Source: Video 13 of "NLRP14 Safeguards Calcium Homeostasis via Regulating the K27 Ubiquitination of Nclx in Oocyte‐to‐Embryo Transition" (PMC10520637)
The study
The authors make Nlrp14 knockout mice with CRISPR/Cas9 and ask what NLRP14, a protein the egg supplies, does in oocytes and early embryos, including in calcium handling and mitochondria.

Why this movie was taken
It shows metaphase-II oocytes from Nlrp14 knockout females during parthenogenetic activation (activation without sperm, in calcium-free CZB medium with 10 mM SrCl2). Video 12 is the matching control. The oocytes were injected with Mt-GCaMP6s mRNA, a calcium sensor targeted to mitochondria (green, brighter when mitochondrial calcium rises). Single time-lapse confocal view of a group of oocytes. The printed clock runs from 0 to about 2 h 52 min, over 100 frames, so about 104 s apart if evenly spaced. The delay between adding strontium and the first frame is not stated. Scale bar 150, unit not printed, probably µm. The small inset at top right and the colour bar marked Time appear to be software overlays. The genotype comes from the caption list; no label in the frames confirms it.

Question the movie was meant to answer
Does the mitochondrial calcium signal change over time in knockout oocytes during activation, and if so, how?

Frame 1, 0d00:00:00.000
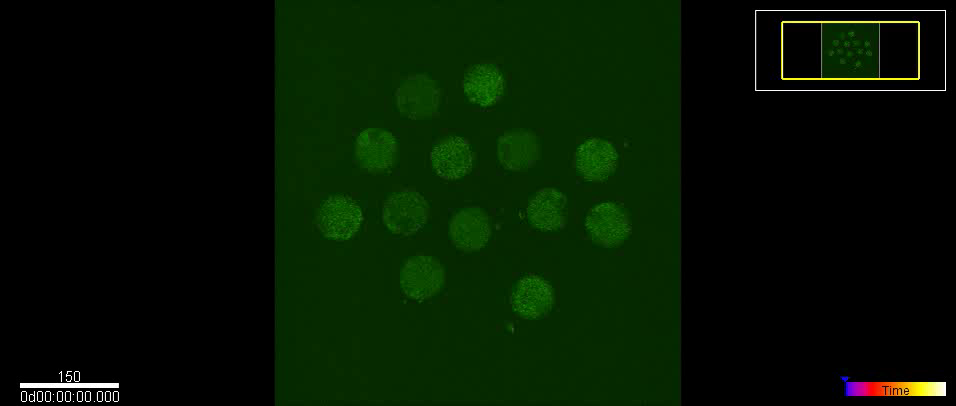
These are mouse eggs held at metaphase II, and the question is how their mitochondria handle calcium when the arrest is broken without sperm. In normal eggs, strontium enters through plasma-membrane channels and promotes repeated calcium release from the endoplasmic reticulum through IP3 receptors. Each cytosolic rise drives CaMKII, which leads to cyclin B destruction and meiotic exit. Mitochondria take up part of each pulse through the calcium uniporter, which stimulates the ATP production that pumps need to refill the stores. With no external calcium, these eggs must rely on internal stores, so the movie tests whether eggs lacking NLRP14 still pass pulses to their mitochondria.

Thirteen round, undivided oocytes all carry Mt-GCaMP6s signal, finely granular in many, as expected for mitochondria spread through the cytoplasm. Their levels differ: some are clearly brighter, while a few are dim and smooth. That could reflect unequal matrix calcium, but equally unequal mRNA dose or focal depth, so each egg is best compared with itself over time. Because strontium was added an unknown time earlier, this frame is not necessarily a resting baseline. Sampling roughly every 104 s could also miss or distort brief transients.

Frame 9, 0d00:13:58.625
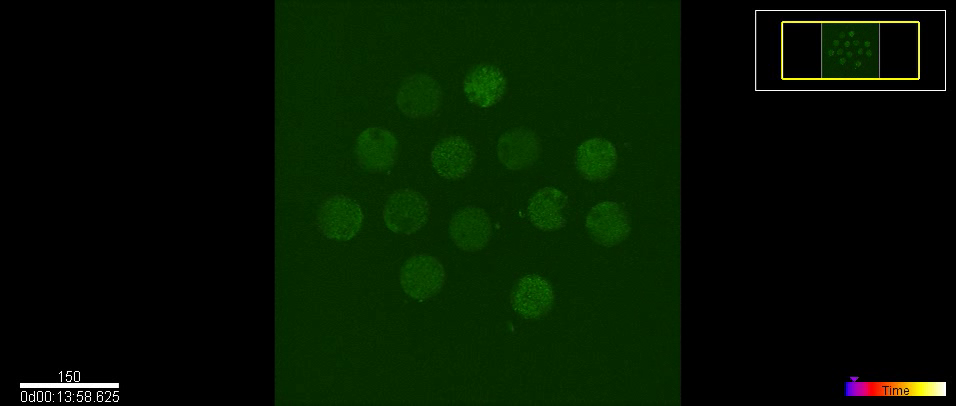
The knockout eggs' mitochondria show no visible calcium surge in these 14 minutes. Mt-GCaMP6s instead fades steadily in every egg, by about a third in several, while the topmost egg loses only about an eighth, and no sampled frame stands out as a flash. A steady decline could mean that matrix calcium is settling as efflux, mainly through the sodium-calcium exchanger, slightly outpaces uptake, perhaps because the stores pass on little calcium without an external supply. Bleaching or a small focus shift could produce a fade too, although eggs differ in how much they lose. Control eggs that have not yet fired fade similarly, so the decline is not evidence of a knockout defect. Pulses lasting less than the gap between frames could also have been missed.

All thirteen eggs stay round and undivided. Two show a clearer signal-poor patch near the cortex, one in the upper left of the group and one toward the right. This is probably a zone with few mitochondria, possibly around the spindle, but without a DNA or spindle marker, meiotic resumption cannot be judged.

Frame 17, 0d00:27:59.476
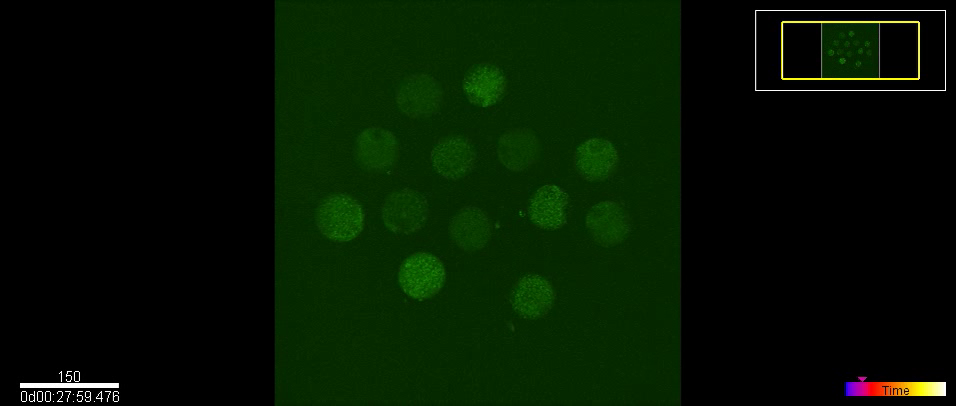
Individual knockout eggs now load their mitochondria with calcium, each on its own schedule. In the leftmost egg, Mt-GCaMP6s brightens by about 21 min and is still raised at 28 min. In the lower-left egg, it jumps from dim to among the brightest between 22.5 and 26 min, then stays high. The egg right of centre with the cortical signal-poor patch rises more modestly over the same period. Neighbours stay flat or keep fading, so a shared focus or illumination change cannot explain these rises.

Strontium probably triggers IP3-receptor release at a different moment in each egg, and the uniporter carries the ion inward. The signal lasts for minutes, suggesting a prolonged first release or matrix efflux lagging behind uptake. Strontium entering the matrix could also contribute, since it can bind calcium sensors. These rises weaken my earlier suggestion that the stores pass on little calcium, at least for these eggs. Repeated pulses are not yet shown, and all the eggs remain undivided.

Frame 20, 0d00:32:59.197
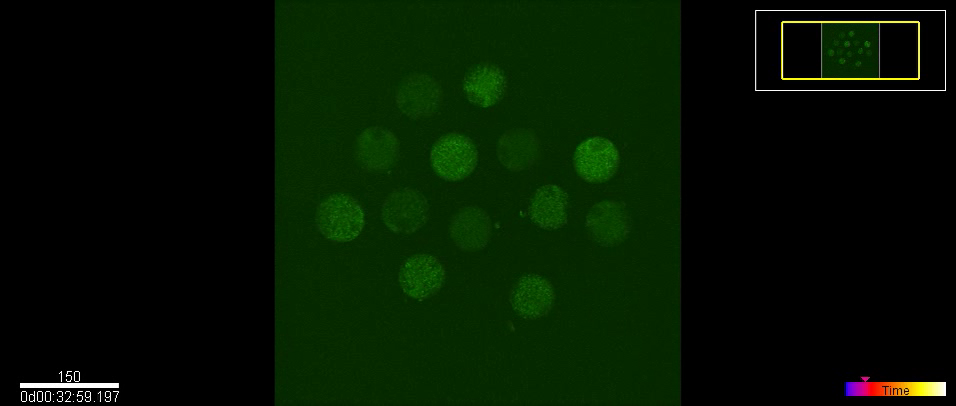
Two more knockout eggs load their mitochondria, while an earlier responder unloads. In the egg with the cortical patch on the group's right edge, which had shown no earlier rise, Mt-GCaMP6s nearly doubles between 28 and 29.5 min, then stays high. The egg near the top centre of the group stays dim until 31.5 min and is bright by 33 min. Meanwhile the lower-left egg, high since about 24 min, loses roughly half of its rise between 31.5 and 33 min, though it remains above its earlier dim level.

So both the upstroke and much of the fall can fit within one sampling gap, with a plateau of several minutes between them. This suggests that store release opens uniporter uptake quickly and keeps cytosolic calcium raised for the length of the plateau; once release stops, sodium-calcium exchange probably clears much of the matrix load within a couple of minutes. The separate timing fits each egg reaching its own IP3-receptor release threshold. The egg right of centre loses its modest rise over the same minutes. None has yet shown a clear second rise, so oscillation remains unproven.

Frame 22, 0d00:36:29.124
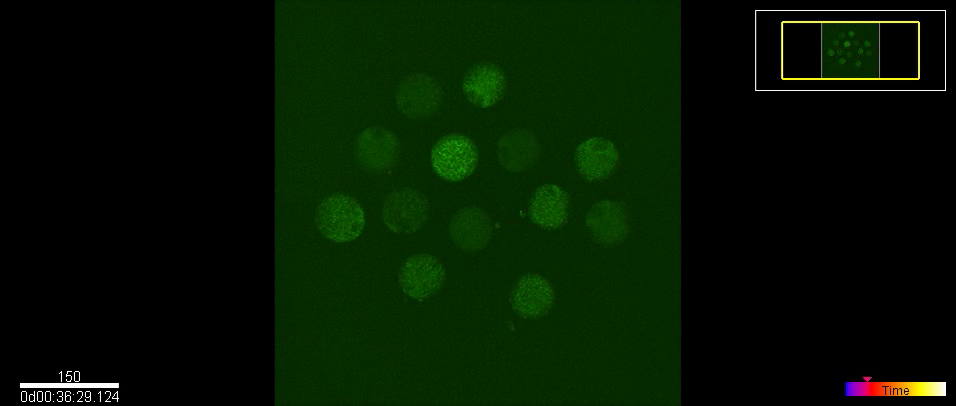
The mitochondria of one knockout egg end their calcium load abruptly, while another egg's are still filling. In the right-hand egg with the cortical patch, Mt-GCaMP6s stays high to 34.5 min, only slightly down from 33 min, then drops almost to its starting level by 36.5 min. Its raised phase therefore lasted roughly 5 to 8 minutes and ended within one sampling gap, as most of the lower-left egg's fall did. Matrix efflux can thus work within about two minutes, so the preceding plateau probably reflects cytosolic calcium kept high by continuing store release, with sodium-calcium exchange emptying the matrix once release stops.

The egg near the top centre of the group brightens further, so uptake still exceeds efflux there. The lower-left egg now declines only gently. The egg right of centre, whose first modest rise had drained away by 33 min, brightens again by 36.5 min, perhaps starting a second small load. The dim eggs remain quiet.

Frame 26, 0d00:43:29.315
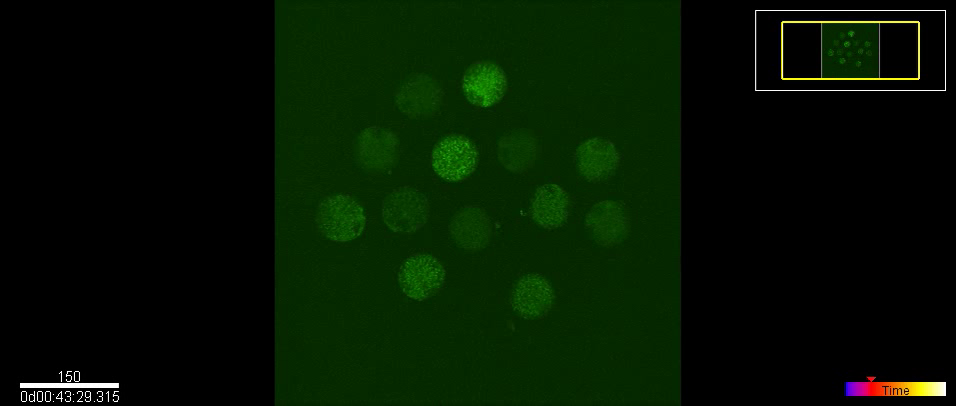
Knockout eggs now fire twice, so their calcium release can recover after the first pulse. In the lower-left egg, Mt-GCaMP6s had faded, then doubles between 36.5 and 38 min, stays high to about 41.5 min and drops by 43.5 min. Its two upstrokes lie roughly 12 to 15 minutes apart. The egg right of centre makes a weaker second pulse, peaking near 38 min and gone by 41.5 min, about 12 minutes after its first. The endoplasmic reticulum probably reloads through its SERCA pumps between releases, recapturing calcium and possibly storing strontium, since the medium supplies no calcium. One repeat does not show how regular or lasting the rhythm is.

The topmost egg begins its own mitochondrial load, brightening from about 41.5 min and further by 43.5 min. The bright egg just below it has held its load for more than 10 minutes, and the leftmost egg has stayed raised for over 20, consistent with prolonged release. The first transient is also the longest in many eggs of the control movie, so a long first load is not peculiar to the knockout. Several dim eggs remain quiet.

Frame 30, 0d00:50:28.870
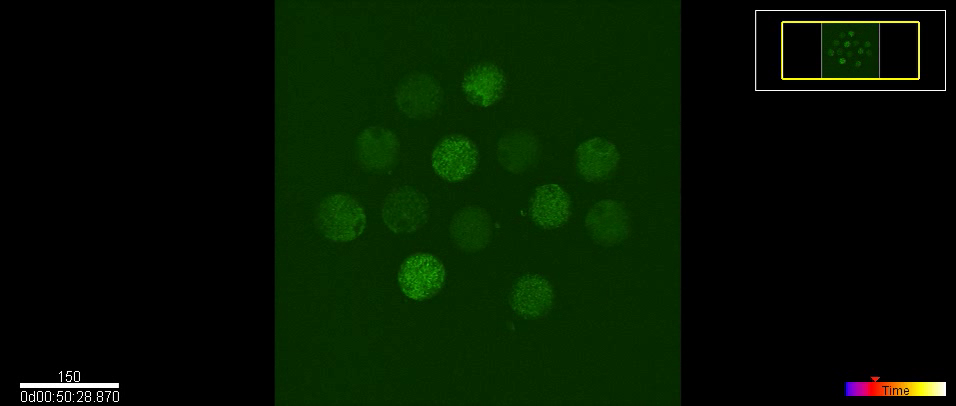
The lower-left knockout egg fires a third time, which makes its calcium release a repeating rhythm. Its Mt-GCaMP6s had fallen to a moderate level by 45 min, jumps by 47 min, and is still high at 50.5 min. This upstroke follows the last by roughly 7 to 10 minutes, so its stores probably refill and release again without external calcium, with strontium possibly sustaining the cycle.

The leftmost egg ends its first load after about 26 minutes, dropping between 45 and 48.5 min, then brightens again by 50.5 min: a second pulse begins almost as soon as the long first one has cleared. The topmost egg holds its load to about 45 min and is back near its starting level by 48.5 min, so its raised phase lasted only about 5 minutes. The bright egg below it fades slowly, after a load far longer than that. The egg right of centre brightens for a third time from about 48.5 min. The dim eggs stay quiet.

In the leftmost egg, a mitochondria-poor pocket at the cortex becomes clearer. It may mark the spindle or an early polar body, but this marker cannot show which, and no egg has divided.

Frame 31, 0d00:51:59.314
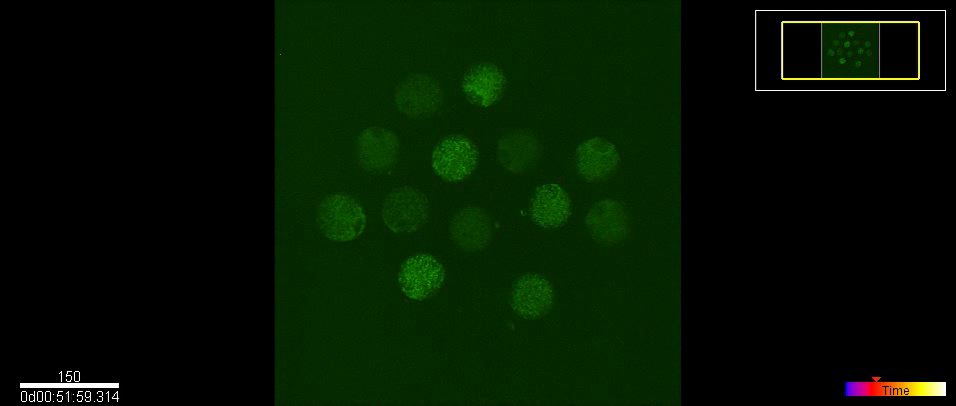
One knockout egg starts to unload its mitochondria over these 90 seconds, while the others hold their calcium states and no new pulse begins. In the lower-left egg, Mt-GCaMP6s falls by about a fifth, so its third load stayed near its peak for only about 4 to 5 minutes. Store release has therefore probably stopped, letting matrix efflux overtake uniporter uptake.

The egg right of centre keeps its third modest load, and the leftmost egg keeps its second. The bright egg near the top centre remains loaded with little further loss, the topmost egg stays at the level it reached after unloading, and the dim eggs stay quiet.

The leftmost egg's cortical pocket persists, with a thin rim of mitochondrial signal outside it. That makes a real mitochondria-excluding region more likely than a passing focus effect, though its identity remains open and no egg has divided.

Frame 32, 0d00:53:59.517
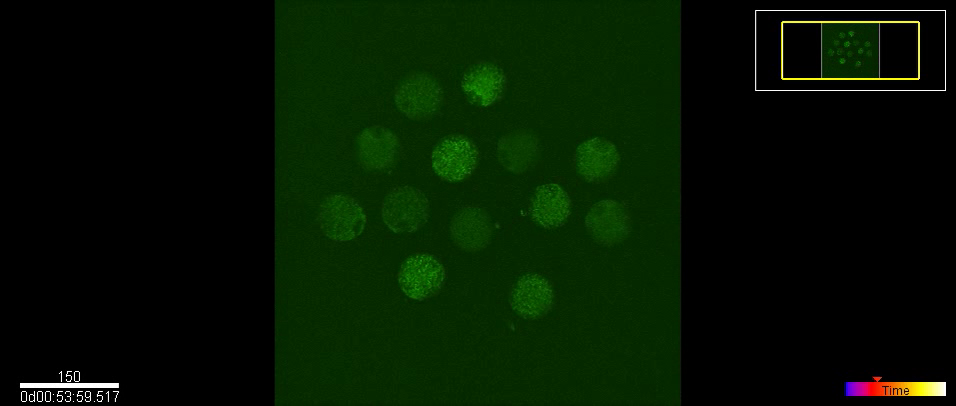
One formerly quiet knockout egg probably starts to load its mitochondria, while two loaded eggs empty theirs. In the dim egg just left of the topmost one, Mt-GCaMP6s rises by about a third and its mitochondrial grain becomes clearer. Its dim neighbours brighten only slightly, which favours local calcium uptake, but one frame cannot establish a pulse. The leftmost egg drops back almost to its resting level, so its second load lasted only 2 to 5 minutes, much shorter than its first. The lower-left egg keeps easing about seven minutes into its third load. Matrix efflux therefore probably exceeds uptake in both. The bright egg near the top centre still holds its load.

Mitochondria-poor pockets at the cortex are now clearer in two more eggs, the upper-left one and the dim one beside the leftmost egg. Several eggs sharing this feature hints at spindle or polar-body regions becoming visible as meiosis resumes, but without a DNA marker that remains a guess.

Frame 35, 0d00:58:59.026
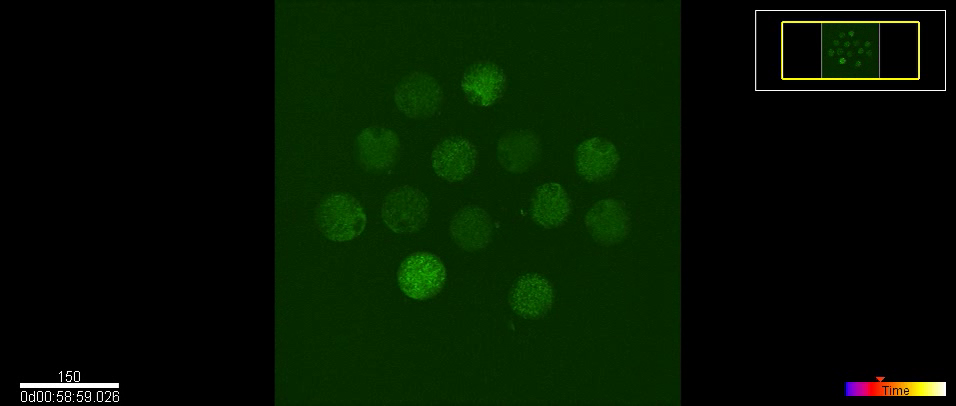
The lower-left knockout egg fires a fourth time, so its stores can still refill and release nearly an hour into the recording. Its Mt-GCaMP6s keeps easing down to 57.5 min, then jumps by 59 min to the brightest level in the group. This upstroke follows the third by roughly 10 to 14 minutes, within the spread of the earlier intervals. The pattern of slow matrix unloading and then rapid uptake fits renewed IP3-receptor release reaching the uniporter before the previous load has fully cleared.

The bright egg near the top centre dims clearly by 55.5 min and stays lower, so efflux is now ending its long load. The leftmost egg brightens modestly in the last frame, perhaps a new rise. The dim egg beside the topmost one falls back by 55.5 min, so the sustained load I suggested did not develop; that rise was a brief pulse or flicker.

The cortical mitochondria-poor pockets persist, and no egg has divided.

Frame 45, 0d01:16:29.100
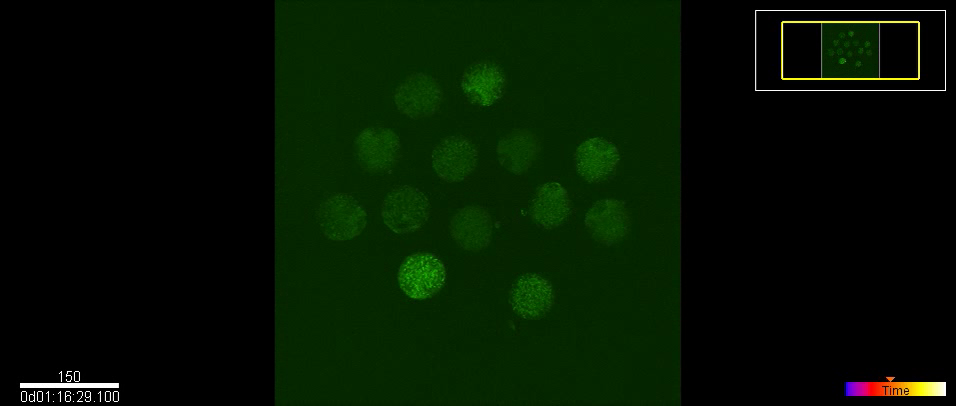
The lower-left knockout egg completes another cycle and fires a fifth time, so its release machinery is still working after more than an hour without external calcium. Its Mt-GCaMP6s eases from 59 min to a moderate level by 71 min, jumps by 73 min and is still high at 76.5 min. This upstroke follows the fourth by roughly 12 to 15 minutes, at the long end of its earlier spacing. That may mean slower store refilling, but one interval cannot show that the rhythm is slowing.

The leftmost egg's rise at 59 min was brief, gone by 62.5 min. Another modest rise spans about 69.5 to 71 min and has gone by 73 min, so this egg now makes short, weak pulses about 10 minutes apart, reflecting smaller releases or faster matrix efflux. The dim egg beside the topmost one also brightens by about a third at 64 and 66 min and then falls back, about 10 minutes after its first flicker; the repeat makes small real pulses more likely there.

The bright egg near the top centre keeps emptying gradually, while the other dim eggs show no pulse. The egg beside the leftmost one keeps its mitochondria-poor pocket with a bright outer rim, but no egg has divided.

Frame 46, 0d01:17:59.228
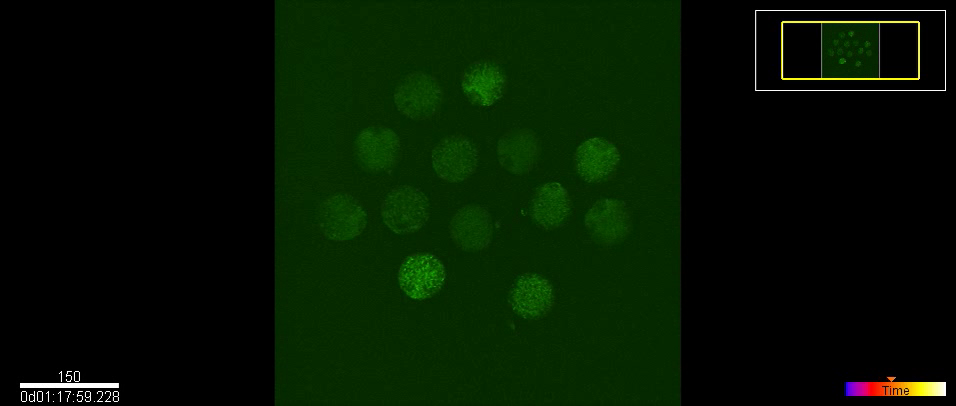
The lower-left knockout egg begins to unload its mitochondria over these 90 seconds, and no egg starts a new pulse. Its Mt-GCaMP6s falls by about a sixth roughly five minutes after its fifth upstroke, though it stays the brightest in the group. It turned down at the same stage of its third load, so each release in this egg probably lasts about four to five minutes before matrix efflux overtakes uniporter uptake. The topmost and right-hand eggs keep their intermediate signals, and the dim eggs stay quiet, so this egg's repeated release is not drawing its neighbours into step.

The egg right of centre keeps a small mitochondria-poor cap with a bright rim, and its outline is drawn out slightly toward it. The cap is unchanged over this interval. It could be a cortical bulge over the spindle or a forming second polar body, which would mean meiosis is resuming, but without a DNA or membrane marker that remains a guess.

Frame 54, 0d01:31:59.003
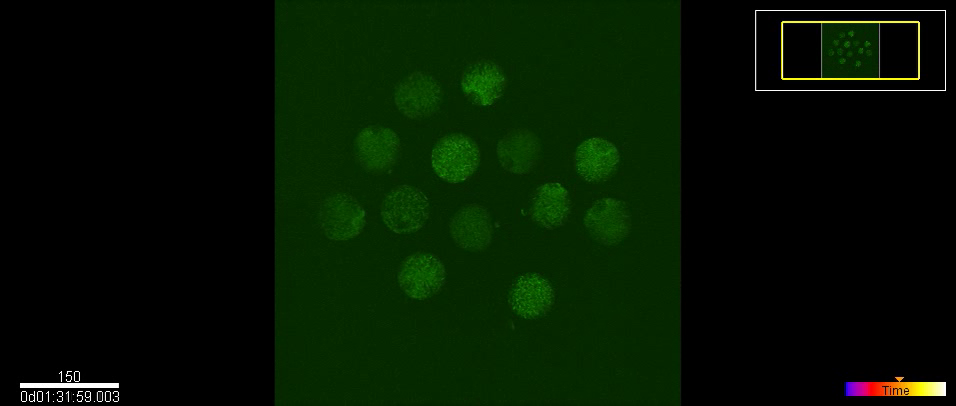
A quiet central knockout egg, below and slightly left of the topmost one, abruptly loads its mitochondria: Mt-GCaMP6s is low at 90.5 min and bright throughout the cytoplasm at 92 min, while neighbours do not change. It is the egg that held the long early load, so its stores can fire again nearly an hour after its first upstroke, probably because slow refilling delays the next IP3-receptor release.

The lower-left egg's fifth load keeps falling to about 83.5 min, then declines gently. No sixth upstroke has appeared about 19 to 21 minutes after the fifth, longer than any earlier gap, so its rhythm is probably slowing as stores run down or release becomes less excitable.

The leftmost egg makes another brief pulse at 80 to 81.5 min, fading by 83.5 min. The egg right of centre makes its own small, slower pulse: it rises from about 83 min, peaks near 87 min and has largely subsided by 92 min, its first in over half an hour. All eggs brighten slightly together at about 80 min, which is probably an imaging shift rather than uptake. The cortical pockets persist, and no egg has divided.

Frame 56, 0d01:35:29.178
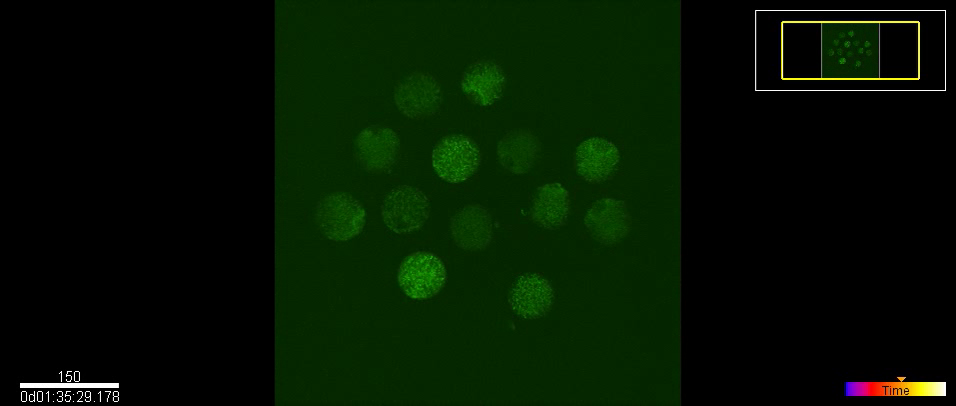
The lower-left knockout egg fires a sixth time, so its rhythm has lengthened rather than stopped. Its Mt-GCaMP6s doubles between 92 and 94 min and stays high at 95.5 min. This upstroke follows the fifth by about 19 to 23 minutes, the longest gap yet. The new load looks about as bright as earlier ones, which weakens my suggestion that the stores are running down. More likely they refill more slowly, or the IP3 receptors need longer to become excitable again, although a saturated sensor could hide a smaller release.

The central egg below the topmost one holds its new load, so its rise was a sustained uptake, not a brief flicker. The leftmost egg brightens in the last frame, probably starting another of its weak pulses. The egg right of centre is back at its resting level. The remaining dim eggs stay quiet, the cortical mitochondria-poor pockets persist, and no egg has divided.

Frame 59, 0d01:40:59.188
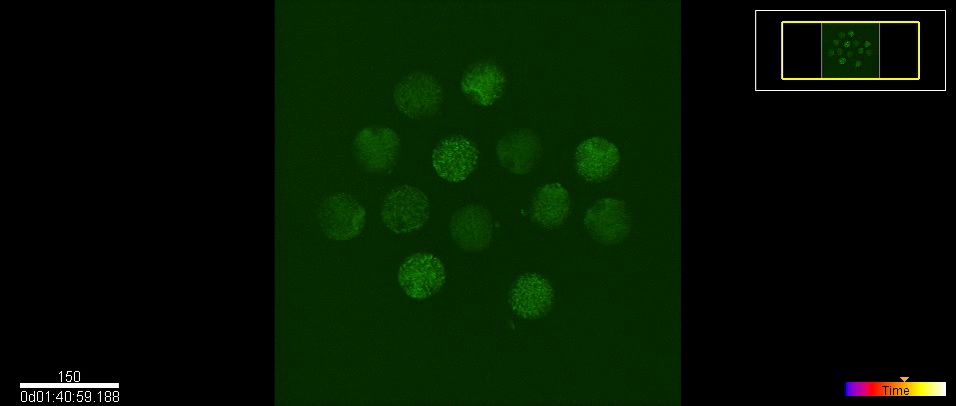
The mitochondria of the active knockout eggs are now mostly unloading, and no egg fires a new strong pulse. In the lower-left egg, Mt-GCaMP6s steps down by 97.5 min and then eases, remaining among the brightest at 101 min, about seven to nine minutes into its sixth load. The central egg below the topmost one holds its load to about 99 min and then falls by 101 min. Matrix efflux, probably through sodium-calcium exchange, therefore exceeds uptake in both by the end of the interval, as expected if store release has stopped in each.

The leftmost egg's rise lasts to about 97.5 min and is gone by 99 min, which supports a repeated, short and weak pulse with little sustained uptake. Nearly all the other eggs, including the upper one on the group's right edge, brighten a little together between 99 and 101 min. Such a step across independent eggs is more likely a focus or illumination change than calcium uptake. The dim eggs show no clear pulse.

The cortical mitochondria-poor pockets persist, and no egg has divided, so these calcium cycles cannot yet be linked to completed meiosis.

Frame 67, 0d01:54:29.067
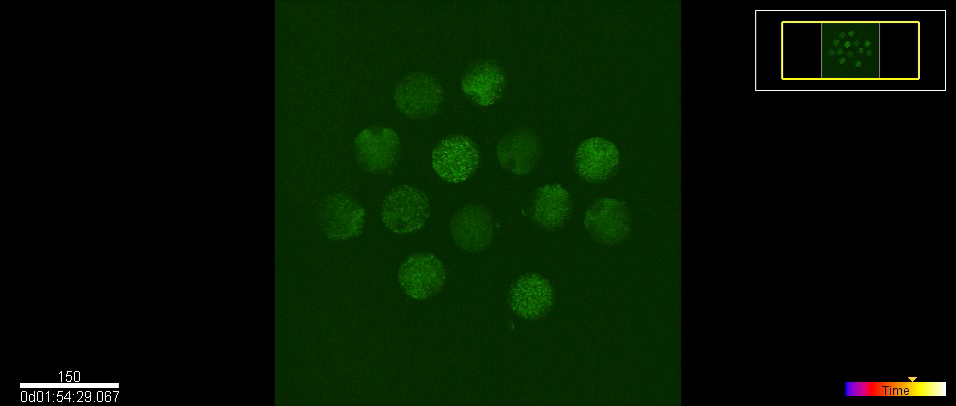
The central knockout egg below the topmost one empties its mitochondria and then refills them. Its Mt-GCaMP6s falls steadily from 101 min to a trough at 107.5 min, jumps by 109.5 min and climbs slightly further over the next few minutes, to the brightest level in the group by 114.5 min. Roughly 15 to 19 minutes separate this upstroke from its last, so a second egg now repeats on a timescale similar to the lower-left egg's recent gaps. The trough suggests that store release paused and matrix efflux won; SERCA pumps then probably refilled the endoplasmic reticulum enough for IP3 receptors to open again. Most of the filling fits within one sampling gap, and the small further climb suggests that uptake slightly exceeds efflux while release continues.

The lower-left egg unloads gently throughout, with no seventh upstroke 20 to 22 minutes after its sixth. That is still within its longest earlier gap, so it has not clearly stopped. The leftmost egg stays at rest, and the upper right-edge egg and the dim eggs show no pulse. The cortical pockets persist, and no egg has divided.

